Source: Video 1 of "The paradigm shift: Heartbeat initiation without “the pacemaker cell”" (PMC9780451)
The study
The authors use computer models of small groups of connected sinoatrial node cells to ask how the heart's rhythmic impulses arise. The sinoatrial node is the tissue that paces the heart.

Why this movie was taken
It is an experimental recording, not a simulation, reused from an earlier imaging study (Bychkov et al., 2020) as background for the models. It shows calcium imaging at individual-cell resolution in the central part of the mouse sinoatrial node. One greyscale panel; brightness is taken to report calcium (brighter when calcium rises). The paper does not name the indicator here and mentions no drug or genetic change for this recording. Frame interval, duration and scale are not given. A small white mark at the top left edge is cut off and unreadable.

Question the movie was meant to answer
How does calcium behave over time in individual cells across this tissue, and how do cells compare with one another?

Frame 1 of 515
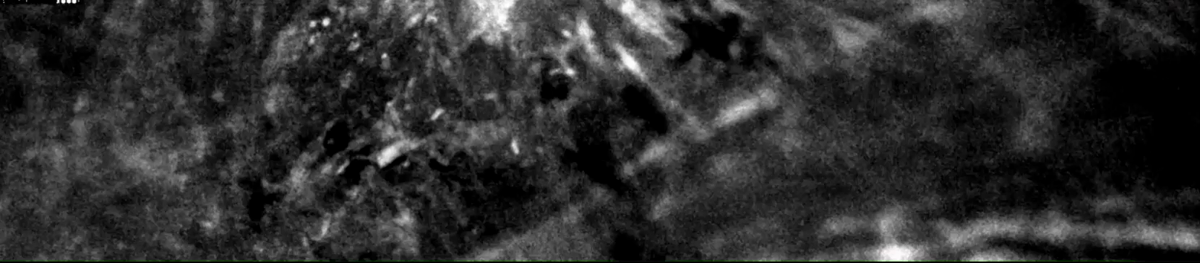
The sinoatrial node cells in this sheet of mouse tissue are small, weakly contractile cardiomyocytes in a connective-tissue mesh, coupled sparsely by gap junctions. From work on isolated cells, each is known to pair two oscillators. During diastole, HCN ("funny") and calcium currents depolarise the membrane while ryanodine receptors release local puffs of calcium from the sarcoplasmic reticulum. The sodium-calcium exchanger extrudes that calcium, carrying inward current that helps bring the cell to threshold. L-type channels then fire the action potential and trigger a cell-wide calcium transient, which SERCA and the exchanger clear. The recording asks whether neighbouring cells share one rhythm or differ in rate, amplitude and timing, some perhaps giving only local, subthreshold releases.

At this moment the tissue shows no uniform, node-wide calcium rise. Signal is strong in a few elongated, obliquely aligned profiles, probably single cells or small bundles, and in a long strand along one edge, while most tissue is dim. The dark gaps are probably matrix, vessels or unloaded cells, and the small bright specks could be calcium release or merely trapped dye. One frame cannot separate active calcium from uneven indicator loading or focus, so only brightness changes over time will reveal which cells are firing.

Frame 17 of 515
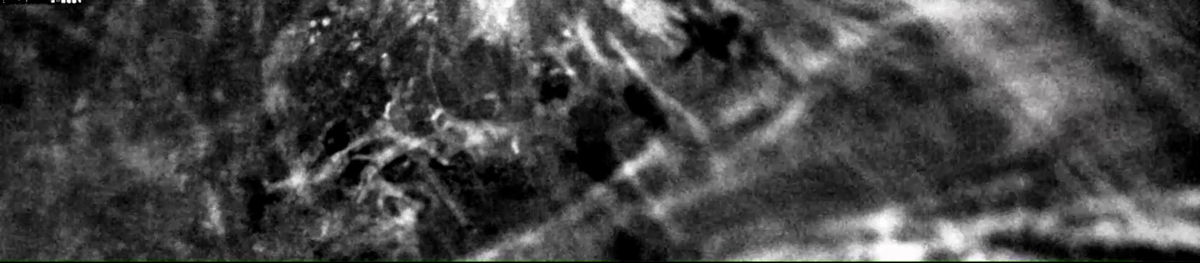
The node has fired a beat. After a quiescent opening, a calcium rise just perceptible around frame 6 becomes strong by frame 9, consistent with action potentials opening L-type channels and triggering ryanodine-receptor release. The broad band and crossing strands on one side brighten steeply, peak around frames 12 to 14, and the band is already dimming now, as SERCA and the exchanger probably clear calcium.

Amid the dark-gapped mesh, slender branching cells, barely visible before, light up in the same beat. They rise more gradually and stay bright while the band decays, so cells sharing one beat differ in time course. They might be pacemaker cells, but shape alone cannot rule out interstitial or glial cells. No starting site or conduction direction is resolved.

The far side beyond the mesh changes little, through weak loading, focus or lower activity. Many round specks in the mesh stay constant, favouring trapped dye over calcium release.

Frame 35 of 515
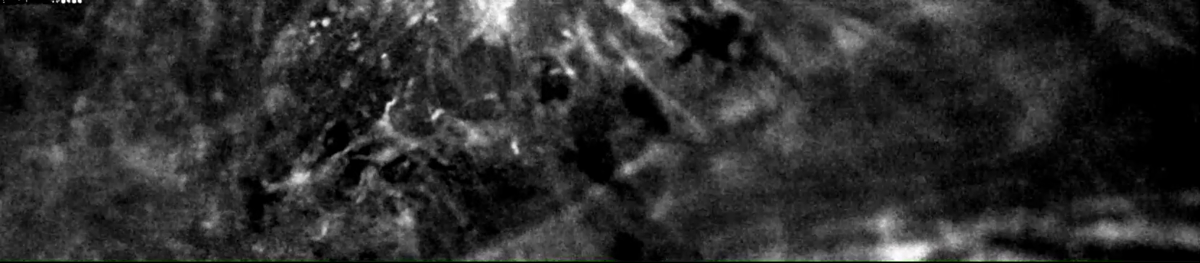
The sinoatrial tissue is relaxing into diastole: the calcium raised by the beat is being cleared and no second beat begins. SERCA is probably returning most of it to the sarcoplasmic reticulum, while the sodium-calcium exchanger extrudes the rest, an inward current that in isolated pacemaker cells supports the next depolarisation.

The cells do not recover together. The broad band loses most of its signal by about frame 26, then fades slowly, as expected when clearance slows at lower calcium. The crossing strands linger until roughly frames 29 to 35. The branching cells in the mesh fade later still and remain faintly visible, supporting the earlier contrast in time course. Slower uptake, later or longer release, or dye buffering could each explain this.

The edge strand dims but stays bright, so part of its signal is probably resting indicator fluorescence. No distinct local release stands out during this decline, though small, brief events could be missed.

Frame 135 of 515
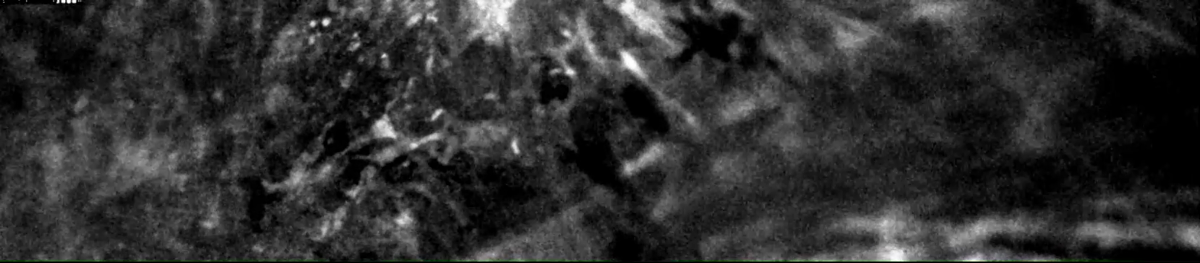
The node is beating repeatedly, but its cells do not share one calcium schedule. The broad band fires near frames 42, 75 and 110, a 34-frame cycle with almost equal peaks. Two sets of strands instead alternate in opposite order. The strand curving away from the branched dark gap is strong at 75 but weak at 42 and 110; the arc alongside the edge strand and the nearby oblique strand are strong at 42 and 110 but weak at 75. Each set may fire on every second beat, or show calcium alternans, a beat-to-beat change in transient size.

Other cells leave the band's rhythm. A slender pair near the bright upper patch lights around 40, with the band, and again around 97, well before it. On the far side, quiet until now, a fan of fine strands and two slender strands farther out light from about 118 to 136, some 10 frames after the band. The tissue hardly moves sideways, which weakens contraction as the cause; late conduction or a local rhythm fits better.

In a spindle-shaped cell beside a dark gap, calcium rises midway along a thin process around 65 and creeps into the body by about 115. This looks like a slow wave that two band upstrokes do not reset. Its cell type is unknown.

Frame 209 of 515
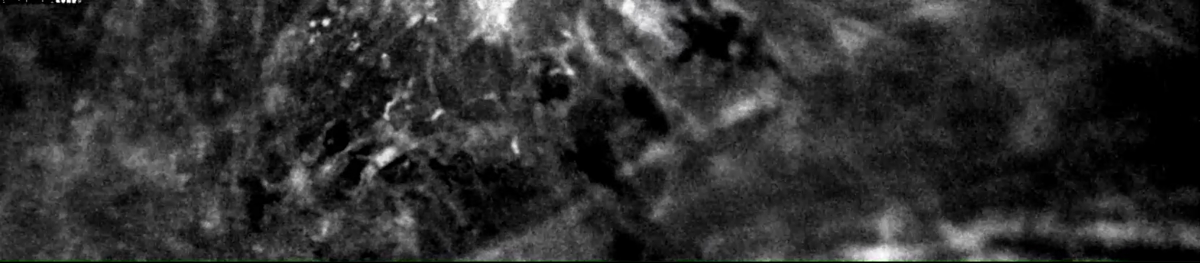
The node keeps a steady rhythm in its main band, which fires near frames 144 and 178, peaks about five frames later and is close to diastolic by 201. That points to regular triggering, release and clearance, and the small mesh-border cell rises with both beats. The two strand sets keep alternating: the curved strand is strong at 144 and weak at 178, the arc and the oblique strand the reverse. The oblique strands peak around 186 to 196 and are still fading now.

The slender pair fires again from about 155 to 170, as the band's calcium falls. Its three onsets are 57 to 59 frames apart, so it seems to keep a slower rhythm that slides against the band. In the spindle-shaped cell the slow calcium wave reaches the end of the body around 145 to 155 and fades by about 170; the next beat then gives it only a small rise. The far-side fan stays quiet through both beats.

In the mesh, the branching cells lit now, brightening from about 188, are not the set that dominated at 135. This favours intermittent or slower local rhythms over a fixed conduction delay. Weak coupling or subthreshold activity could explain the skipping, and non-myocyte calcium signalling remains possible.

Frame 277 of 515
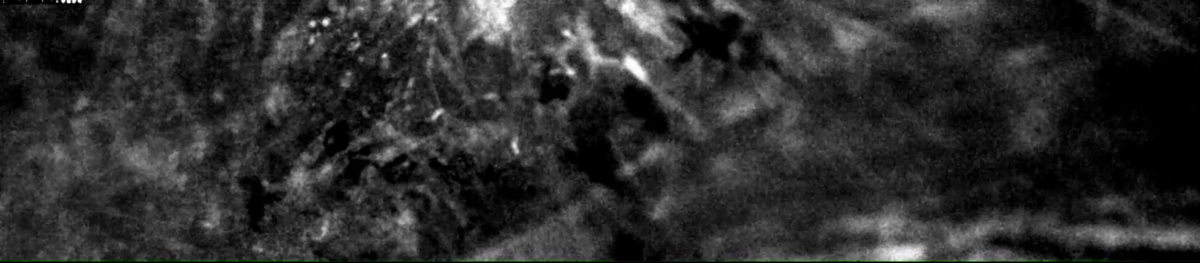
The node's main band keeps its clockwork, firing near frames 211 and 246. In the second beat it is strong by 247, brightest near 251 and almost diastolic by 264. Calcium rises within about four frames but takes three times longer or more to clear, as expected when triggered release outpaces SERCA and the exchanger. The mesh-border cell follows both beats, and the strand sets again alternate.

Cells along the border of the mesh add something new. Two long, straight strands, silent until now, flash together at about 212, just after the band, and fade after 225; the beat at 246 does not relight them. On the far side, the two outer strands fire with the same beat, without their earlier 10-frame delay, while the fan stays quiet. The slender pair lights from about 215 to 230, close to 59 frames after its last onset. Such cells may be excitable but rarely reach threshold, though their type is unknown.

In the spindle-shaped cell, a new calcium wave begins midway along the thin process around 215, enters the body by about 249 and is still advancing at 277. It passes the beat at 246 without being reset, which argues for release spreading within the cell rather than triggered by each band beat. The mesh cell prominent at 209 has gone quiet.

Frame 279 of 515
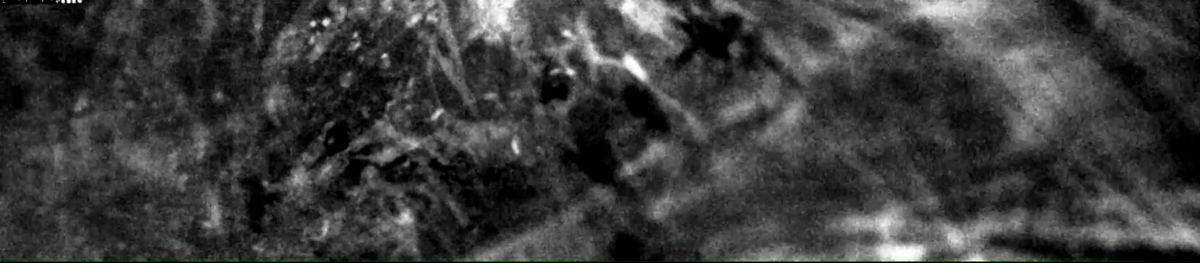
The node's main band is firing its next beat on schedule. At frame 277 the band is still mostly dim, with two faint separate patches; by 278 both are brighter and the tissue between them is filling in, and by 279 they have merged into one continuous bright region. The previous upstroke fell between frames 243 and 247, so the 34-frame period holds. This fast, nearly simultaneous rise fits action potentials opening L-type channels and triggering ryanodine-receptor release in many coupled cells.

The two patches may be cells that release first, or simply better-loaded or better-focused cells that cross visibility sooner, so they cannot be called the pacemaker site. The oblique strands beyond the band emerge only at 279, again slightly behind it.

Slender cells in the mesh also brighten over these frames, joining this beat. The spindle-shaped cell was already bright and stays so, its calcium still elevated from the previous cycle as the new beat begins, while the tissue beyond the mesh barely changes.

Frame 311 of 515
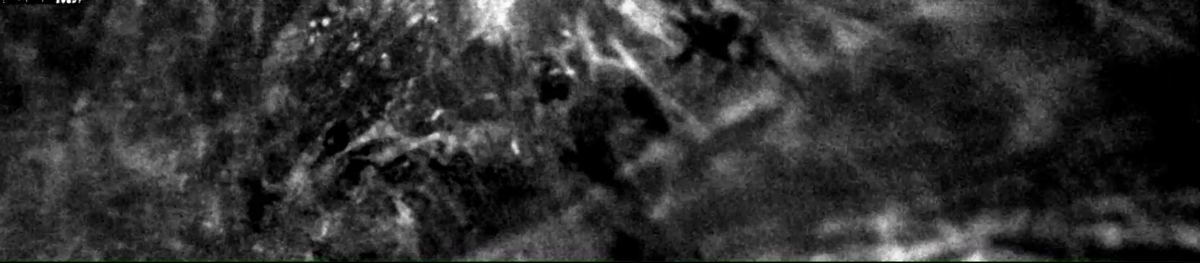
The node completes another beat and returns toward diastole. Calcium in the main band peaks near frame 284, falls quickly through 295, then more slowly to a minimum around 306 to 310, and no new upstroke is clear by 311. The mesh-border cell flashes with the band, while the oblique strands and branching mesh cells are strongest near 287 to 294 and still fading now, again showing slower release or clearance. This beat belongs to the curved strand; the arc beside the edge strand is weak.

The slender pair lights almost together with the band this time and fades from about 292, so its slower rhythm has slid back into step.

The calcium wave in the spindle-shaped cell now fills the body. It is brightest around 289 to 295, stays high beyond 300 and is only starting to dim by 311. The beat at 279 adds to this signal but neither starts nor ends it.

On the far side, the two outer strands light from about 284 to 298, some five frames after the band; the fan itself stays dark. This is 74 frames after the previous flash there, near two band cycles, so these strands may respond to only every second beat, with a variable delay.

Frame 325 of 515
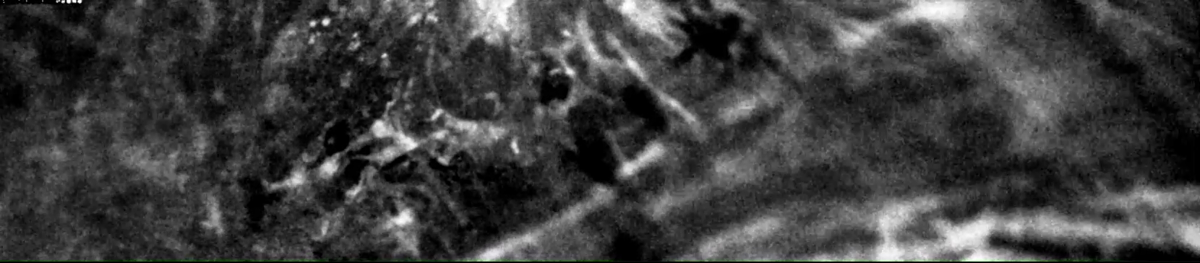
The node's main band fires on schedule, about 34 frames after the last upstroke. It is nearly diastolic at frame 311, brightens along its whole visible length by 313, peaks around 316 to 318 and is well into decline by 325. This again fits triggered release followed by slower clearance through SERCA and the exchanger. No travelling front is resolved within the band. The patch faintly visible at 311 is also among the last parts to fade, which favours better loading or focus over a site that releases first.

The mesh-border cell joins by 316 and is fading by 325. This is a strong beat for the arc beside the edge strand and for the oblique strand, a weak one for the curved strand, so the alternation continues. The oblique strands stay bright as the band decays, and branching mesh cells keep brightening to about 323 to 325. One beat therefore contains both brief and prolonged calcium signals.

In the spindle-shaped cell the calcium wave has reached the end of the body and is dying away, falling steadily from about 313 to 325 although the node has just fired. The far-side fan and the outer strands both stay dark, as expected if the outer strands skip alternate beats.

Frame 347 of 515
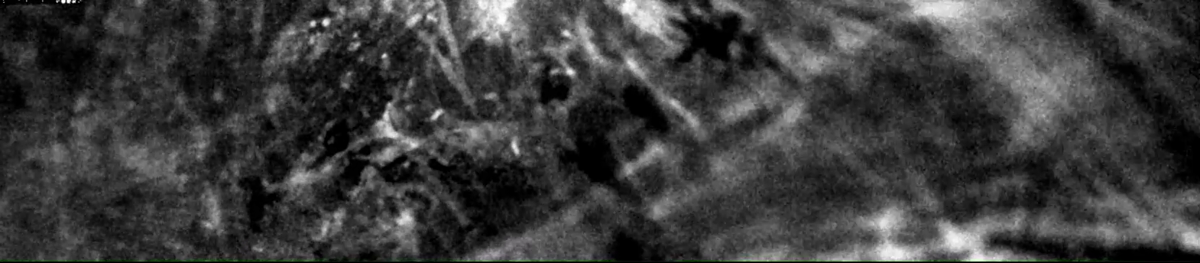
The node clears one beat's calcium and starts the next. Signal in the main band falls quickly to about frame 332, then slowly to a minimum near 343, and is strong again at 347, 34 frames after the last upstroke. Seven such cycles lead back to the beat at 110, so the coupled band keeps a very stable period.

In late diastole, the slender pair near the bright upper patch lights up by frame 340, while the band is still falling, and stays lit at 347. It leads the band by about seven frames here, led it by about 13 at frame 97 and rose with it at 40 and 278. Its own onsets remain 57 to 63 frames apart. A steady slower rhythm sliding past the band explains this better than a fixed lead, so the pair is not simply driving each beat.

The branching mesh cells fade unevenly from about 336, and one stays bright as the new beat begins. The far-side fan and outer strands give no flash. The spindle-shaped cell is back at rest: its last wave has ended and the next has not begun.

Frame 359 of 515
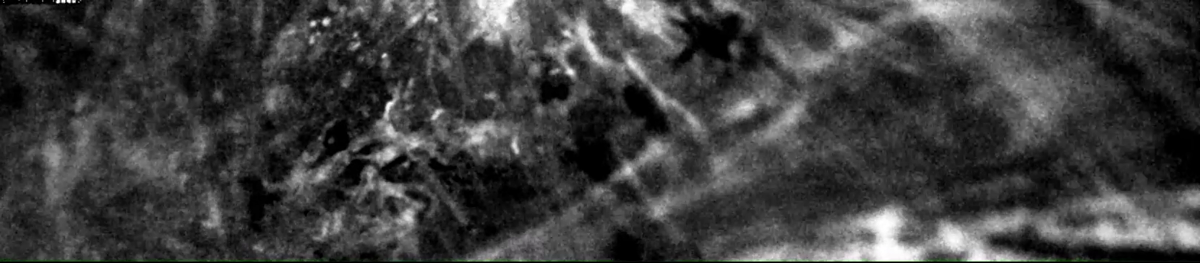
The main band completes another fast rise and begins clearing: its calcium is brightest around 351 to 353 and clearly lower by 359, while the oblique strands stay bright. Triggered release again appears uniform along the band, with the same patch fading last. The curved strand has its strong beat and the arc beside the edge strand its weak one. The slender early pair stays lit into the band's peak, then fades from about 355, so its signal overlaps the new beat rather than ending before it.

On the far side, the two outer strands light again within about three frames of the band's upstroke and are still visible at 359; the fan stays dark. Their last flash was about 65 frames earlier, so they have now answered alternate beats of the band twice running, with delays that vary between beats. Two-to-one capture of poorly coupled or slowly recovering cells would give this pattern.

The long, thin profile beside the dark gaps brightens with the beat and is already falling at 359, and the spindle-shaped body shows only a small rise. This is a brief, beat-linked transient, unlike the slow wave seen there before. Mesh branches remain active, but their brightest parts shift, consistent with staggered activation.

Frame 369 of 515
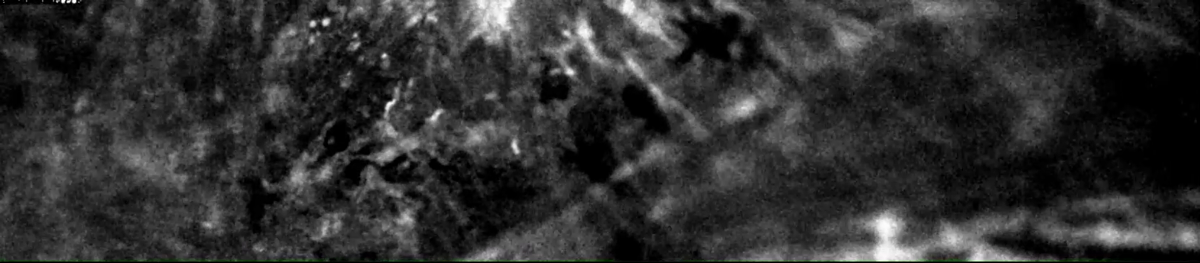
The node's cells are clearing the last beat's calcium, and no new upstroke begins; at the established spacing the next is due around frame 379 to 381. Calcium in the main band falls smoothly from 359 and is low by 369, and the tissue above the edge strand darkens with it. The strand dims only partly, again suggesting that a resting indicator signal underlies its transient. SERCA and the sodium-calcium exchanger probably drive this decline.

The oblique strands now fade substantially too, but a short profile between them stays distinct at 369. A small cell or segment there may clear calcium more slowly, though heavier loading would also make it stand out. The far end of the long profile beside the dark gaps returns to its resting level, confirming that this cycle gave it only a brief transient. Mesh branches dim gradually. A tiny curved profile among them, brightest around 355, is still well above its resting level at 369 but falling, so it carries a prolonged calcium signal rather than trapped dye. The far-side outer strands fade without a second flash, so their response in this cycle appears to be ending.

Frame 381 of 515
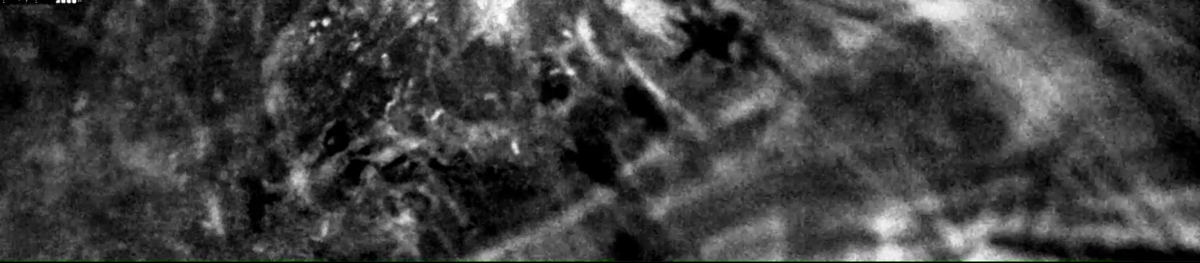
The main band is firing its next beat on schedule. Its calcium drifts to a minimum around frames 375 to 377, rises faintly along the band at 379 and is strong by 381, 34 frames after the last upstroke. The slow decline and abrupt rise fit SERCA and exchanger clearance followed by action-potential-triggered release. The mesh-border cell, the arc above the edge strand and the oblique strands all brighten by 381, so this beat recruits them within about two frames, with no resolved starting site.

In the mesh, a star-shaped branching cell brightens from about 373, before the band, and is still lit at 381. It may be a late responder to the previous beat or follow its own rhythm; leading the band in time does not make it the pacemaker. Midway along the thin process of the spindle-shaped cell, calcium also begins to climb before the band fires, where two earlier waves began; another slow wave is probably starting. The tiny curved profile keeps fading to 381, as a prolonged calcium signal would. The far-side fan stays quiet.

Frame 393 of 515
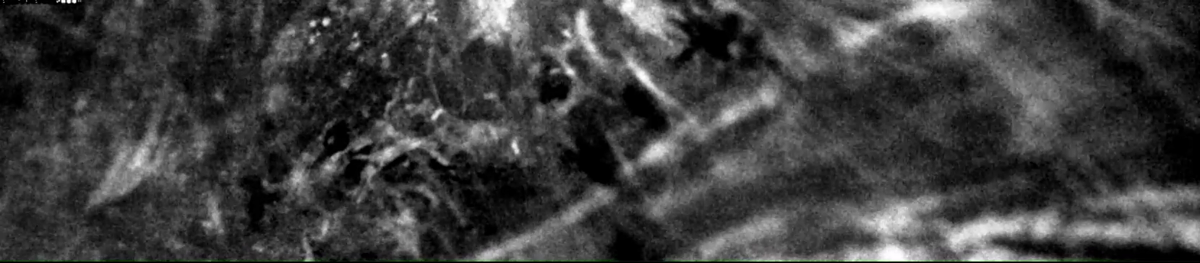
The node's main band completes its beat while the far-side fan is recruited late. Calcium in the band peaks around frames 383 to 385, then falls steadily and is well down by 393, with the same patch fading last. The oblique strands instead keep brightening to about 389 and remain strong at 393, again showing slower release or clearance, and the mesh-border cell fades gradually.

The fan is quiet through 387, appears faintly in its middle by 389, and by 391 to 393 is bright down to its pointed end. This is only its second flash of the recording, eight band beats after the first, and both begin 8 to 10 frames after the band's upstroke. A rare response with a repeatable delay suggests cells that usually fail to reach threshold but conduct late when they succeed. Two flashes cannot exclude a slow local rhythm. The outer strands beside it stay dark, so neighbours on the far side answer different beats.

The star-shaped cell dims by 393 as neighbouring mesh branches stay lit. In the spindle-shaped cell, the new wave brightens the thin process strongly and is reaching the near edge of the body, which otherwise shows only a small beat-linked rise.

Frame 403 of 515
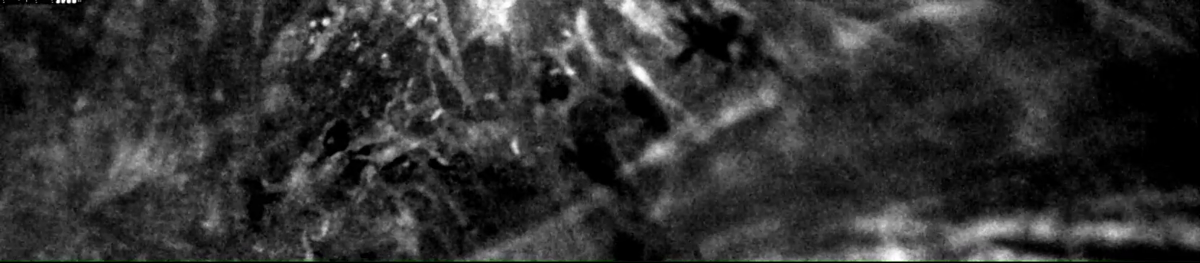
The node is clearing this beat's calcium while some cells in the mesh begin a new rise. The main band declines smoothly from 393 to nearly its diastolic level by 403, and its usual patch fades last. The oblique strands follow, weakening mainly after about 398, which fits slower release or clearance.

The far-side fan stays bright to about 396 to 398, then fades and loses its sharp strands by 403, as falling calcium would produce.

The slender pair beside the bright upper patch emerges around 398 to 400 and is distinct by 403, about 59 frames after its last onset. The band's next upstroke is due around 413 to 415, so the pair precedes it by about 14 frames, against seven in its last appearance. A slower rhythm of its own accounts for this shift. A neighbouring slender cell brightens with the pair, more strongly than at the pair's last flash, as if it joins some of these events only partly.

In the spindle-shaped cell the calcium wave has moved from the thin process into the lower part of the body, repeating the path taken around 249.

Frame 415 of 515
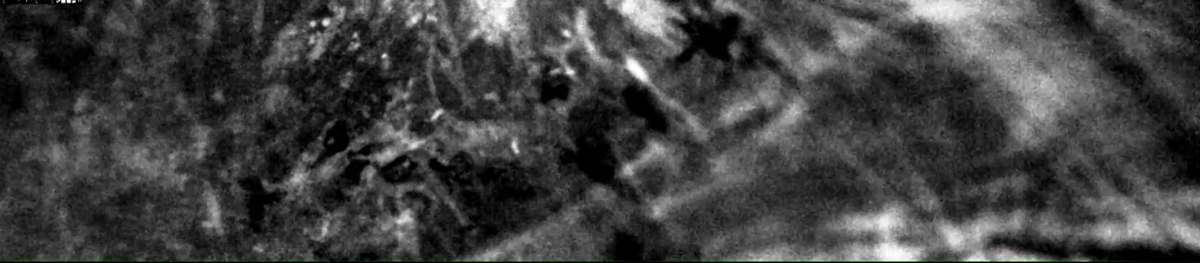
The main band fires again on schedule. Its calcium reaches a diastolic low around frames 409 to 411, rises faintly along its length at 413 and is strong by 415, 34 frames after the upstroke at 381. The same patch stays faintly visible throughout diastole, consistent with better loading or focus, and again no starting site is resolved. The mesh-border cell and the strands flanking the crossing bundle light within the same two to four frames, as expected if one action potential recruits coupled cells.

The slender early pair stays lit to about 411 to 413, then is fading by 415 as the band rises. Near 347 to 353 it overlapped the band's peak, so its phase does drift, favouring loose coupling or a slower rhythm. The short profile among the oblique strands holds its signal through diastole yet looks weaker at 415 while its neighbours brighten; separate timing or contraction-driven displacement could explain this. The spindle-shaped cell stays bright throughout, again carrying raised calcium into a new beat, while the far-side fan is quiet.

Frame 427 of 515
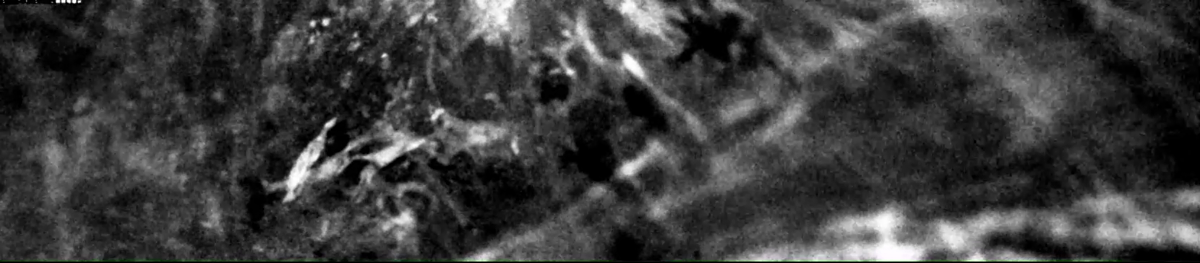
The node completes another beat while cells with rarer signals join it. Calcium in the main band is highest around frames 417 to 421, then falls quickly toward its diastolic level by 427, its usual patch fading last. The oblique strands weaken less, again suggesting slower release or clearance. In the spindle-shaped cell the wave is filling the body.

At the far-side end of the mesh, a branching cell made of fine strands beside a small dark gap lights for the first time. It emerges around 421, seven frames after the band's upstroke, is distinct by 423 and is still brightening at 427. Part of it had stayed flat through every earlier beat. It lies inside the mesh, well apart from the far-side fan, which is dark now. Because the surrounding tissue hardly moves, a true calcium rise is more likely than a focus shift; whether the beat triggered it cannot be told from one event. Neighbouring mesh branches brighten more gradually from about 419.

Beyond the mesh, the two outer strands light within about three frames of the band and weaken by 427. They have now answered three alternate beats in a row.

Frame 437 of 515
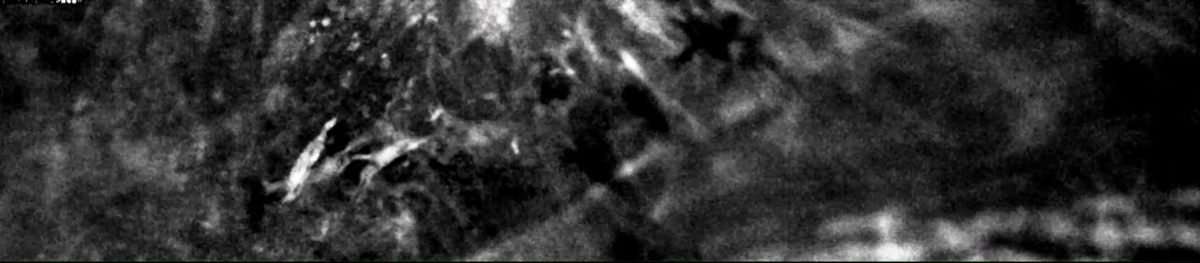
The node relaxes into diastole, with no new beat yet; the next is due around 447 to 449. The main band fades only slightly further from 432, and its usual patch still outlasts its surroundings. The oblique strands lose most of their excess signal by about 434 to 437. Tissue above the edge strand darkens smoothly while the strand dims only partly. SERCA and the sodium-calcium exchanger probably produce this slow tail of clearance.

The branching cell at the far-side end of the mesh reaches its peak around 428 to 433 and barely dims by 437, about 23 frames after the band's upstroke. The band clears half of its calcium in about 13 frames, so this cell either releases for longer or clears far more slowly, as a non-myocyte or a poorly coupled pacemaker cell might.

In the mesh, a neighbouring branch also stays bright while others toward the dark gaps fade, so even adjacent cells clear separately. In the spindle-shaped cell the body holds its calcium as the thin process dims behind it, as expected when a wave moves from process to body.

